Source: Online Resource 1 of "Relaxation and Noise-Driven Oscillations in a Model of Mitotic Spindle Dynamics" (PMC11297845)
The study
The authors use mathematical models and computer simulations of a spindle pole, pulled by force generators at the cell cortex and pushed back towards the cell centre by microtubules, to study how the mitotic spindle moves before the chromosomes separate. Live imaging of dividing cells motivates the modelling.

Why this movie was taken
It is the live-imaging example of cell division in Xenopus laevis embryo epithelial tissue, probably the animal cap at about stage 10-11, with no experimental treatment mentioned. GFP-alpha-tubulin (green) labels microtubules, including the mitotic spindle; mCherry-Histone 2B (magenta) labels DNA, including the metaphase plate, which lies perpendicular to the long axis of the spindle. It is a single two-colour panel of 224 frames with several cells in view. The file has no descriptive caption, so the markers are taken from the matching figure; whether the tissue was excised or in a whole embryo, and which cell is of main interest, are unsure. Frame interval and scale are not given.

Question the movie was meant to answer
How, if at all, do the spindle and metaphase plate change position and orientation as a cell goes through mitosis?

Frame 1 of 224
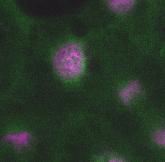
This epithelium in an early Xenopus embryo is a sheet of large, yolk-rich cells that keep dividing while they stay joined to their neighbours. When a cell enters mitosis, its chromosomes condense, the nuclear envelope breaks down, and microtubules from two centrosomes build a bipolar spindle that lines the chromosomes up as a metaphase plate. In many animal cells, cortical dynein pulls on astral microtubules while microtubules pressing on the cortex push the poles back inward. The balance positions and turns the spindle, and so sets the division axis. The movie asks how that force balance moves the spindle and plate before the chromosomes separate.

At the start, the most prominent cell is probably in prophase. Its histone-marked chromatin still fills a large, rounded nucleus, but unevenly, with brighter clumps that suggest condensation is under way. Tubulin is concentrated in a rim around the nucleus, thickest on two sides, which could be microtubules gathering around separating centrosomes, though no distinct asters are resolved. There is no spindle or plate yet, so no division axis can be read. Neighbouring cells have smaller, fainter or irregular chromatin masses without an obvious spindle; their cycle stage is unclear, partly because some may lie out of focus.

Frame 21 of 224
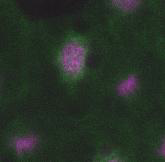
The prominent cell is moving further through prophase, and its nucleus is probably close to envelope breakdown. The histone-marked chromatin draws in gradually, losing about a fifth of its width but little of its length, so the rounded nucleus becomes an upright oval. Condensing chromosomes could cause this, perhaps helped by microtubules pressing on the nucleus, though a shift in focal plane could also make it look smaller.

Tubulin is rearranging at the same time. Midway through, it was thickest along one flank and lower corner of the nucleus; now it forms diffuse caps at both ends of the oval, with a thinner rim along the sides. This fits two centrosomes reaching opposite sides of the nucleus and gathering microtubules, which strengthens the earlier prophase reading, although the centrosomes themselves are unresolved. If so, the first spindle axis would run between the caps. No plate has formed.

The nearest neighbour's chromatin draws into a compact, bright bar while the tubulin around it fades, and another neighbour's chromatin is bright with short projections on one side. Neither has a spindle, so both may be daughter chromosome sets late in mitosis, perhaps in telophase, although focus could contribute.

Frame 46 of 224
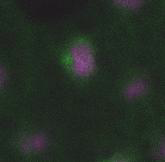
The prominent cell is probably passing from late prophase into early prometaphase, as microtubules gather into one main focus beside the chromosomes. Tubulin first thickens along one long flank of the oval, then tightens into a compact patch there, while the cap at the lower end and the rim on the opposite flank fade and a weaker cap remains at the upper end. Partway through, the chromatin is notched where the patch abuts it, and by the end that side is flatter. In other cells, centrosomal microtubules and dynein dent and tear the nuclear envelope at such sites, so this patch is probably a forming pole, although the envelope is unlabelled and breakdown cannot be timed.

My earlier end-to-end axis now looks doubtful: the first axis may run across the oval, but no matching second pole is visible, perhaps because it lies out of focus. There is still no clear bipolar spindle or plate.

The chromatin's sideways shift is largely shared by neighbouring nuclei, so it mostly reflects tissue or stage drift. The neighbours' histone signal also dims, possibly through a focus change.

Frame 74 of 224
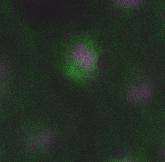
The prominent cell is probably in prometaphase, with a spindle forming around chromosomes that are not yet clearly aligned. Until about frame 55 the tubulin focus stays on the long flank of the oval chromatin. The chromatin then rounds up as microtubules spread around it, probably because the nuclear envelope has opened and its shape no longer constrains the chromosomes. By frame 69 the chromosomes appear as a bent, two-lobed mass with the focus in its hollow, and by frame 74 as a narrower oblique bar. Kinetochore and chromosome-arm forces could be gathering them, but the chromatin in view shrinks by nearly half while neighbouring nuclei stay dim and blurred. The focal plane may therefore cut only one face of the mass, and the bar is not good evidence for a plate.

The strong focus moves about 40–50° around the chromosomes toward the oval's former lower end, and a weaker tubulin mass now lies across the bar. This supports a crosswise spindle axis, now turned, with the fainter pole perhaps tilted out of focus. Because the chromatin rounded first, the oblique arrangement probably arose anew across this axis rather than by the oval rotating as a unit. Cortical pulling could turn the poles, but so could continuing centrosome separation.

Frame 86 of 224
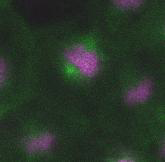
The prominent cell now has a recognisable bipolar spindle and is probably in late prometaphase. Tubulin is concentrated on opposite sides of the chromosomes, stronger at the original focus and weaker across from it, which supports the earlier idea that a second pole was tilted or out of focus. The histone-marked chromosomes lie roughly perpendicular to the line between these poles, as expected when microtubules from both sides pull on them. They form a broad, uneven band rather than a thin plate, so alignment is probably incomplete, or the plate is tilted to the imaging plane.

The chromosome mass looks dim and two-lobed around frames 78–82, then bright and continuous by 86. Neighbouring nuclei brighten at the same time, so refocusing explains much of this, and supports reading the narrow bar at frame 74 as a partial slice through the chromosomes. The spindle axis changes little, which suggests that the earlier turning has paused, with torques on the poles nearly balanced.

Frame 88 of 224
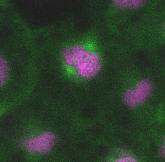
The spindle holds its axis over this short interval, and both poles now sit close against the chromosomes. Tubulin at the fainter pole becomes brighter and more compact until it about matches the original focus, which strengthens the bipolar reading. The line between the poles barely turns or lengthens, so any forces on them are either close to balanced or too slow to show in two frames.

The chromosome mass looks brighter and broader, with a hollow facing each pole. Neighbouring nuclei also brighten and sharpen, so better focus probably explains most of this rather than new condensation or chromosomes spreading apart. The hollows suggest that the poles and their microtubules occupy space at the edge of the mass, perhaps pressing into it.

With the chromosomes still so thick along the spindle axis, "late prometaphase" may have been too advanced: the cell is safer called prometaphase, with congression unfinished, although a tilted plate could also look this broad.

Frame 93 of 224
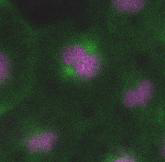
The prometaphase spindle essentially holds its position: both poles stay nested against opposite sides of the chromosomes, and the line between them turns by no more than a few degrees and does not clearly lengthen. The pause in turning noted earlier therefore continues, consistent with nearly balanced torques on the poles, although without a known frame interval slow movement cannot be excluded.

The chromosome mass keeps a waist between the poles, with fuller lobes to either side. These hollows persist as the histone signal fades, so they are probably real features rather than a product of the sharper focus at frame 88. Microtubules around each pole may be pushing chromosome arms aside, or may simply occupy space there while chromosomes gather around a short spindle. The mass has not thinned into a plate, so congression still looks unfinished.

Neighbouring nuclei dim as well, so the fading suggests focus or bleaching, not chromatin decondensing.

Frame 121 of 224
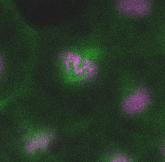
The spindle has matured enough to pull most chromosomes toward its equator, and it now moves as a unit. Through frame 98 it keeps the earlier form; then, by about frames 107–112, the compact poles broaden into two microtubule masses while the chromosomes narrow into a bar between them. This fits growing half-spindles and congression, making late prometaphase near metaphase likely.

The pole axis turns roughly 20° clockwise by about frame 113 and returns close to its starting angle by frame 121, mostly after 115. The chromosome bar turns the same way and back, so the pause in turning has ended. One brief swing cannot establish an oscillation, but it would fit cortical pulling opposed by a restoring microtubule push. The spindle also shifts downward by about a fifth of the bar's length to frame 113 and partly returns by 118. The right neighbour moves down too but does not return, and the lower neighbour does not follow, so drift does not explain the whole movement.

By frame 121 the bar has opened into separate strands, some reaching toward the lower-left pole. Incomplete alignment or tilt of the plate could explain this; anaphase is unlikely, because there are no two separating chromosome sets and the poles are no farther apart.

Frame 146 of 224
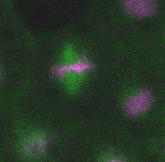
The prominent cell is now in metaphase, or very close to it, and its spindle turns while the plate forms. Chromosomes loose at frame 121 collect into a kinked bar by frames 125–129 and a thin plate by frames 142–146, so those strands were probably still aligning rather than entering anaphase. A small spur at one end suggests an incompletely aligned arm or a slightly tilted plate. Tubulin now forms two tapered half-spindles, and the visible spindle lengthens modestly, through microtubule growth or levelling into the focal plane.

The pole axis and plate turn together by about 45° counterclockwise: gradually to frame 138, faster by 142, then the pole axis nearly stops. The spindle centre also shifts sideways late on, against nearly stationary neighbouring nuclei, so this is not tissue drift. Unequal cortical pulling on astral microtubules could produce both movements, with the stop marking rebalanced torque, but neither forces nor asters are resolved here.

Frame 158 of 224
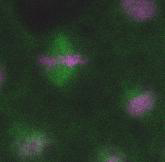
The metaphase spindle is rocking and shifting as a unit, so the torque balance I suggested at frame 146 was only brief. The poles and plate tilt together about 15–20° counterclockwise by frames 148–150, hold roughly there to 154, then swing back about 20–25° by 158, to slightly past the starting angle. Meanwhile the whole spindle moves sideways and toward its upper pole, mostly by frame 150, and stays there while the neighbouring nuclei barely move. The cell is therefore relocating its spindle rather than drifting.

This second out-and-back turn strengthens the case for an oscillation, though it shows no regular period. Cortical dynein pulling unequally on astral microtubules, with microtubule pushing as the restoring force, would fit, but neither is visible.

Spindle length changes little and the chromosomes stay in one equatorial band, so anaphase has not begun. The plate's spur is largely gone by 158; the weak histone signal mid-plate more likely reflects tilt or focus than chromatid separation.

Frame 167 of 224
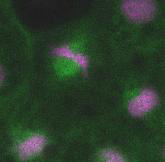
The metaphase spindle keeps turning clockwise, so the return swing noted at frame 158 was passing through its starting angle, not ending there. The plate tilts gradually, by about 10–15° to frame 161 and roughly 30° by 165, then slows. The pole axis follows by a similar amount, so spindle and chromosomes still rotate largely as a unit. Such an overshoot would fit cortical dynein dominating on one side before the microtubule push restores balance, though neither force is visible.

By frame 167 the plate bows around a compact, bright lower half-spindle, while the upper one looks weaker and the spindle shorter. Uneven forces on the two half-spindles could bend the plate, but the neighbouring nuclei sharpen at the same time, so a focus change or a tilted spindle may explain much of this, including the apparent shortening.

The weak mid-plate signal has filled in, supporting the tilt or focus reading. The chromosomes remain one band, so anaphase has not begun.

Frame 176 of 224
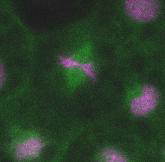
The metaphase spindle has almost stopped turning but is now travelling through the cytoplasm, mainly away from its upper pole. It moves by about a quarter of the plate's length, partly undoing the earlier shift, while neighbouring nuclei move much less. This could be recentring, with microtubules pushing from the near cortex or dynein pulling from the far side, but the cell's edges are too faint to tell.

The plate wavers by less than 10° either way and ends close to its starting angle, while the pole axis turns counterclockwise by no more than about 10°, so the clockwise turn is over. The upper half-spindle recovers and the spindle lengthens and becomes more symmetrical, so the shortening at frame 167 was probably tilt or focus. The plate is still one band, thin in the middle, so anaphase has not begun.

The right neighbour now has a sharp notch in its chromatin facing a tubulin patch, like the main cell at frame 46. Its nucleus is about twice as large in outline as the compact bar of frame 17, so a centrosome denting a nucleus re-formed after division is more likely than prophase.

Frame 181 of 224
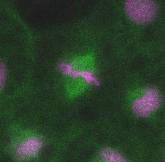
The metaphase spindle keeps travelling through the cytoplasm in the same direction, away from its upper pole, so the possible recentring noted at frame 176 is continuing. It moves by roughly another quarter of the plate's length, mostly after frame 178, while neighbouring nuclei shift much less. Both half-spindles move with the plate and spindle length barely changes, so the whole spindle is relocating. A net force on its poles, from microtubules pushing off the nearer cortex or dynein pulling from the farther one, would do this, though neither is visible.

Rotation is now slight: the plate tilts about 10° clockwise by frames 177–178 and returns by 179, close to measurement error. Translation thus continues while torque appears nearly balanced.

Tubulin brightens in two broad, more even half-spindles, and the thin mid-plate fills in, which suggests levelling into focus or denser microtubules. The chromosomes remain one kinked band, so anaphase has not begun.

The right neighbour's notch looks shallower but blurrier, which focus could explain; its nucleus has not condensed.

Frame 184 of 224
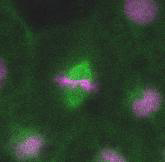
The metaphase spindle is still travelling away from its upper pole, but the torque balance suggested at frame 181 has now broken. It moves by roughly a fifth of the plate's length, fastest between frames 182 and 183, while neighbouring nuclei hardly shift, so this remains true relocation. Its axis holds steady until frame 183; then the poles and plate swing together about 10° counterclockwise, reversing the earlier clockwise trend. The lower pole swings sideways more than the upper, which would fit a changed balance of cortical dynein pulling and microtubule pushing there, though neither is visible.

The lower half-spindle becomes weaker than the upper, perhaps because it has tilted out of focus. The plate nearly parts in the middle at frame 183 but is one kinked band by 184, and spindle length barely changes, so this is not anaphase.

The right neighbour's chromatin is clearly notched again beside its tubulin patch, but its nucleus stays large and uncondensed, so an interphase nucleus dented by a centrosome remains the likelier reading.

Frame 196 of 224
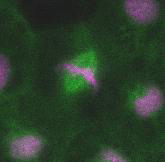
The metaphase spindle is now rocking faster and more widely, which strengthens the case for oscillation. After little change to frame 186, poles and plate swing together about 25° clockwise by 188, return about 30° by 192, then swing clockwise again by 194 and hold there to 196. Alternating dominance of cortical dynein on opposite sides, checked by microtubule pushing, could drive this, but too few cycles are seen to establish a period. In other work on Xenopus embryonic epithelium, metaphase spindles first rotate slowly, then oscillate rapidly toward and away from the cortex before anaphase (PMC5839792).

The spindle's travel also reverses. It creeps on away from its upper pole to about frame 190, then moves back by roughly a third of the plate's length, fastest after 194, while neighbouring nuclei barely shift. Simple recentring therefore looks incomplete as an explanation. A faint tubulin plume extends from the upper pole toward the nearby cell margin by 192–196. These may be astral microtubules through which the cortex pulls, though no force is visible.

Spindle length hardly changes and the kinked plate stays single, so anaphase has not begun.

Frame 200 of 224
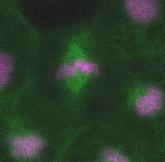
The metaphase spindle is swinging back again, so the hold at frame 196 was a turning point in its rocking rather than a settled axis. Poles and plate barely turn to frame 197, then rotate together about 30° counterclockwise, fastest after 198. Another reversal strengthens the case for oscillation, though the swings remain too few and irregular to give a period.

The upper pole sweeps more than twice as far as the lower one, which swings the opposite way, so the spindle turns about a point between its centre and its lower pole. Stronger dynein pulling on the upper pole's astral microtubules could do this, and that pole is the one nearer the cell margin with a faint tubulin plume above it. The plate also moves about a sixth of its length toward that side, continuing the reversed travel while neighbouring nuclei barely shift.

Both half-spindles become tapered and the spindle looks slightly longer, perhaps by levelling into focus. The plate arches toward the upper pole but stays one band, so anaphase has not begun.

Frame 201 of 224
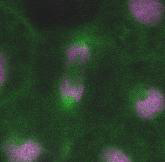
The prominent cell has entered anaphase: its single metaphase plate has become two chromosome sets, about one plate length apart. In other animal cells, this follows satisfaction of the spindle checkpoint, when APC/C activation lets separase cleave the cohesin holding sister chromatids together. Each set now lies against a polar tubulin mass and curves so that its ends trail toward the midzone, as expected when kinetochores lead and chromosome arms drag behind.

The tubulin masses move apart by only about a fifth, so most of the separation probably comes from chromosomes moving poleward (anaphase A), with some spindle elongation (anaphase B). Faint tubulin between the sets fits a central spindle; no furrow is visible.

The axis also turns roughly 10–15° clockwise, so the counterclockwise swing at frame 200 did not set the final division angle. Such a large change in one frame, with neighbouring nuclei jumping too, suggests missing time, so speed and anaphase onset cannot be read.

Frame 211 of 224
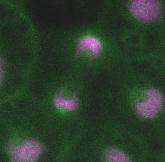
The prominent cell is progressing through late anaphase, and spindle elongation (anaphase B) now appears to drive more of the segregation than the poleward movement I emphasised at frame 201. The chromosome sets move about 60% farther apart, by similar distances in opposite directions, and more slowly toward the end. The polar tubulin masses separate by roughly a quarter, accounting for most of that gain, while each chromosome set draws closer to its pole. Midzone motors sliding microtubules apart and cortical dynein pulling on asters could both contribute, but neither is resolved.

The axis turns another 10–15° clockwise, mostly by frame 204, then holds while separation continues, so elongation no longer swings the spindle visibly.

Polar tubulin thins into rims and midzone tubulin fades, probably through spindle disassembly or defocus. The chromosome sets brighten while neighbouring nuclei do not, which fits late-anaphase compaction, though local focus could contribute. No furrow or nuclear reformation is visible.

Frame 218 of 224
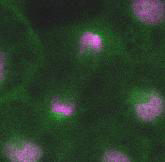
The prominent cell is still elongating its anaphase spindle. The two chromosome sets move about another sixth farther apart, in opposite directions, steadily until about frame 216 and then more slowly, while neighbouring nuclei shift much less. The axis between them stays within a few degrees of its frame 211 angle, supporting a settled division axis, although cortical pulling and midzone sliding still cannot be told apart.

The sets remain compact, with hollows facing the midzone. Tubulin spreads more diffusely around the upper set but stays concentrated outside the lower one, perhaps as polar microtubules reorganise into larger asters, or because focus differs.

The faint tubulin-marked margin on the left advances toward the spindle's equator, starting at about frame 216. This could be early furrow ingression, in which midzone and astral microtubules normally position a RhoA-driven contractile ring. The left neighbour's nucleus, cut by the edge of view, shows no clear inward shift, which argues against that cell simply bulging, but does not exclude it. No matching indentation is visible opposite, and neither nucleus has clearly re-formed.

The right neighbour's notch sharpens beside its tubulin patch while its nucleus stays large, again fitting a centrosome-dented interphase nucleus.

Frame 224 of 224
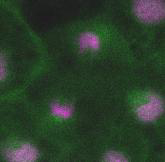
The prominent cell is finishing anaphase and has probably begun cytokinesis. Its chromosome sets separate by only about another 1%, far less than in the previous interval, so chromosome separation has almost stopped, and their axis holds steady within measurement error. The left tubulin-marked margin keeps advancing and sharpens into a blunt wedge aimed at the spindle's equator. The neighbour's nucleus shifts less than the margin, which favours furrow ingression over a simple bulge, although contractile-ring actomyosin is unlabelled and no matching furrow appears opposite. In Xenopus gastrula epithelium, the furrow is known to ingress from the basolateral side toward the apex (PMC3798187), so one focal plane may show only part of it.

Tubulin spreads farther outside the upper set, consistent with a growing telophase aster. Both sets remain compact, so nuclear reformation is not evident. The right neighbour keeps its notch beside the tubulin patch, with no sign of condensation or a spindle.

Across the movie, spindle and plate rocked and travelled together through metaphase, then the axis settled during anaphase. This fits changing cortical pulls opposed by microtubule pushing, but the movie does not measure those forces.

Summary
Cells in this Xenopus epithelium divide while remaining in a sheet. As a cell enters mitosis, microtubules build a bipolar spindle that aligns the chromosomes. In many animal cells, cortical dynein pulling and microtubule pushing then position the spindle.

The prominent cell begins in probable prophase, with condensing chromatin in a large, rounded nucleus (frames 1–21). Tubulin gathers beside the chromatin by frame 46, and by frames 86–88 two poles flank a thick prometaphase chromosome mass. Congression produces a thin plate by frames 142–146, after a brief swing around frames 107–121 and during a turn of about 45°. Through metaphase the spindle and plate rock together and travel back and forth, with wide, rapid swings in frames 186–200. Anaphase appears abruptly at frame 201, probably across missing time. The sets then separate as the spindle elongates, the axis settles from about frame 204, and a probable furrow advances from about frame 216. Neither forces nor the cortex are labelled, and elapsed time is unknown.

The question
The movie answers this clearly for whether the spindle and plate move, but only partly for how. They rotate largely as a unit, reversing direction repeatedly (frames 146–167 and 186–200), and they shift through the cytoplasm while neighbouring nuclei barely move (frames 146–158, 171–184 and 190–200). Turning speeds up: about 3° per frame in frames 121–146, 4° in 146–184 and 8° in 184–200. This fits earlier work on this tissue, in which spindles rotate slowly, then oscillate rapidly before anaphase, and membrane-targeted dynamitin, expected to interfere with dynein, curtails spindle movement (PMC5839792). In anaphase the axis turns a little further, then holds (frames 201–224). Despite the large swings, the final axis lies within roughly 15° of the prometaphase axis at frame 88. The irregular swings are consistent with oscillation but do not establish a period. One focal plane hides tilt, one cell gives no measure of variability, and without scale or frame interval, speeds in real units cannot be calculated. The movie cannot separate pulling from pushing.

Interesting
First, the right neighbour starts as a compact chromatin bar (frames 9–24), about doubles its outline by frame 88, and stays notched beside a tubulin patch in frames 167–224. Growth without a spindle argues against prophase; a nucleus re-formed after division and dented by a centrosome is more likely. Confidence is high in the growth and notch, moderate in the cause. Centrosome and nuclear-envelope markers, a cell-cycle reporter and brief microtubule depolymerisation would test it.

Second, the metaphase plate stays kinked or bowed through much of frames 167–200, even while rotating. Unequal half-spindle forces or uneven chromosome attachment could bend it, but so could viewing a tilted plate. Confidence is moderate. Fast three-dimensional imaging with kinetochore markers, then laser cutting of one half-spindle, would distinguish these.

Third, the left margin advances toward the spindle equator (frames 216–224) with no visible partner opposite. In Xenopus gastrula epithelium the furrow ingresses from the basolateral side toward the apex (PMC3798187), so the focal plane may show only part of it; uneven ingression within the plane, or neighbour tension, could also contribute. Confidence is low to moderate. Membrane and active-RhoA reporters in three dimensions, plus cutting neighbouring junctions, would test it.

